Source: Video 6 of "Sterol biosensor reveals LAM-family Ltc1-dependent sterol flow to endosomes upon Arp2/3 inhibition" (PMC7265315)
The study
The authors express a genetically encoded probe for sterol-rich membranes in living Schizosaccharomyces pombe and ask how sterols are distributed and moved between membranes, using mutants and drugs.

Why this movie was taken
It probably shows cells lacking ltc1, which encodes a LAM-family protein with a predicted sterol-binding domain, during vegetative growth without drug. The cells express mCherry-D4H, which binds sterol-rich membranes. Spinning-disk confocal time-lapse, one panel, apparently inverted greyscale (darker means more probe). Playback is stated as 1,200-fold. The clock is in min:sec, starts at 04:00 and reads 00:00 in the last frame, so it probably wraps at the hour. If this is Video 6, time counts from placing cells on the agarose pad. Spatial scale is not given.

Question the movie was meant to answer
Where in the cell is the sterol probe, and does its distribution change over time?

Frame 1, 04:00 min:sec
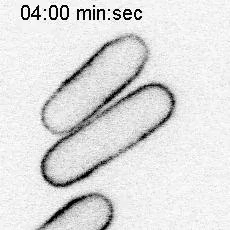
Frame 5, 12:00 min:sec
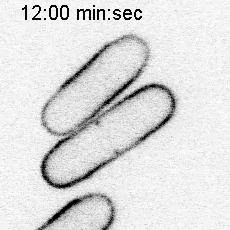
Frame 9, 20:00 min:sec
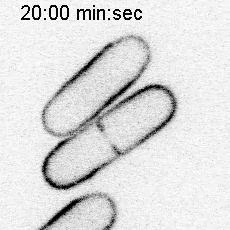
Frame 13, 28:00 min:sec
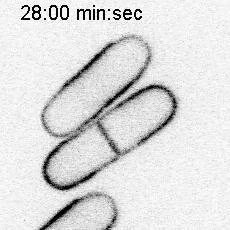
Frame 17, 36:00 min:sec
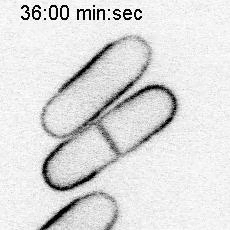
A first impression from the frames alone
Pole label appears to follow the growth cycle: paused ends are rich in sterol probe, growing ends are poor. Frames: the middle cell's poles are strongly labelled while it divides. They look strongest around separation (frames 19-24) and then decline as the daughter nearer the third cell starts to lengthen. The ends of the upper and third cells, which are growing, stay pale throughout. Established knowledge: fission yeast largely stop tip growth during mitosis and septation and then resume at the old end. Inference: one rule could explain the whole field. Accessible sterol builds up at a pole while polarised secretion is directed to the division site, and is diluted or removed when secretion returns. This would make the differences between cells mostly cell-cycle differences. It runs opposite to the picture from filipin, in which growing ends are sterol-rich. D4H sees only accessible inner-leaflet sterol, so the two dyes may be reporting different pools.

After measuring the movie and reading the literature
Sterol-probe-rich poles in one dividing cell, later paling
In one dividing fission yeast cell, probably lacking the sterol-transfer protein Ltc1, both old ends were rich in a sterol probe while the cell was not lengthening and then paled at the very tip after the daughters separated, but other non-growing ends were pale, so a simple link to growth fails.

The tests this idea most needs, a secretion or active-Cdc42 marker and more dividing mutant cells, cannot be run on these movies. The growth rule itself could be tested, and in its simple form it failed.

What is seen is one dividing cell, by elimination probably an untreated ltc1 mutant. From frames 1 to 18 it stays 148-149 px long while it septates. Both old poles are richer than the sides and gain overall, 187 to 223 and 168 to 203 by frame 19, the second unevenly. Clipping understates this. In the same field, 3 of 3 ends of two lengthening cells are pale and end paler.

After separation both old poles pale, 2 of 2, and the loss is at the apex. In one daughter apex signal falls from 1177 to 777 in frames 22-29 while the shoulders hold; in the other the drop is smaller and partly rebounds. Steady shoulders and sides argue against bleaching or focus. Apical clearing is where renewed tip growth would act, but old-end growth could not be separated from rounding of the new end.

Several measurements oppose a growth-rate rule. Both new ends are pale although not expected to grow yet. One upper-cell end gained label while growing slowly, and two neighbours began paling before their fastest growth. The first daughter kept a rich pole for about 8 min of lengthening. In wild type, an end advancing about 22 px and one moving about 2 px are equally pale, and a newborn's leading pole remains about as bright as its sides while the cell grows. In the probable drug-treated mutant, 3 of 3 contact-free ends are pale with little growth. Sites of present or recent secretion being poor explains the new ends and the apical loss better than growth rate does, but that is inference, held at about 50%.

The source paper already reports depletion at growing poles, the contrast with filipin, and the leaflet or accessibility explanations. It plots mutant tip/side at about 0.53 on average, unstaged. What remains new is narrow: in this cell the ratio is about 1.3-1.4 late in division, so pole depletion may depend on cycle stage. My ratio uses clipped display values and a different mask, so the comparison is rough. The laboratory's review offers a flow mechanism for proteins but is cautious about lipids, and Candida D4H is enriched at growth sites. Staging the existing mutant images by septum would decide whether this cell is typical.

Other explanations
(a) Sterol retained on ER-contacted sides without Ltc1 (authors' view), with pole level changed by cell-cycle rearrangement of cortical ER: about 25%. For: the authors describe ER-free zones at tips and division plane, and pale poles without much growth in V6 fit it. Against: alone it predicts lasting pole depletion, but 2 of 2 old poles here exceed the sides. ER not imaged. (b) This one cell is unusual, poles rich for reasons unrelated to the cell cycle: about 15%. For: n = 1; Fig. 5C has one mutant point near 1.2. Against: both poles rise overall and later pale. (c) Focus, tilt or display effects: about 5%. For: clipping; both daughters step down near frame 27; daughters rotate at separation. Against: shoulders and sides hold, background stable. (d) Turgor, curvature or contact changes at separation altering probe binding, or recovery from mounting: about 5%. For: timing after separation. Against: cells in one field change in opposite directions.

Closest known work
Nearest: PMC7265315 (source, opened). Same: probe, species, depletion at growing poles, contrast with filipin, pole depletion in ltc1-delta. Left as new: in one probable ltc1-delta cell, 2 of 2 old poles above side level during division, followed by apical loss. PMC10078680 (opened; same laboratory's review): secretion-driven flows deplete slow membrane-associated proteins from secretion sites; says lipids may mix too fast, so it does not establish the effect for sterol. PMC11437197 (opened by keyword only; no match for sterol, D4H or ltc1). PMC10746211 (opened): D4H in Candida albicans is ENRICHED at growth and division sites, the opposite. PMC8221806 (abstract in a check only): volume growth slows in division and expands rapidly after cytokinesis, a premise of this reading. PMC8448446 (Gerganova 2021): tried, not available. Wachtler 2003 filipin paper: not opened, known only through the source paper.

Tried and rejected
Watershed leaked between touching cells; capsule lengths from the capped fit jittered; both replaced by refined outlines and axial profiles. Bleaching rejected: flat background, steady sides. 'Static end = rich' rejected by 2 of 2 new ends, V1's static end, and 3 of 3 contact-free ends in V6, whose cells went 155->159 and 97->100 px. The fourth V6 end (136->138) touches its neighbour and was excluded. 'Extending end = poorer than static end' rejected in V1's right cell: lower end advanced about 22 px and upper about 2 px in frames 4-29, with band means 86-119 and 87-110. V1's newborn leading pole fell 186->139 (170->139 if frame 1, with different contrast, is left out) but showed no clear apical dip: apex/shoulder varied 0.56-0.83. V2, V3 and file V7 were viewed, not measured. No rate-versus-label correlation: too few cells and clipped values.

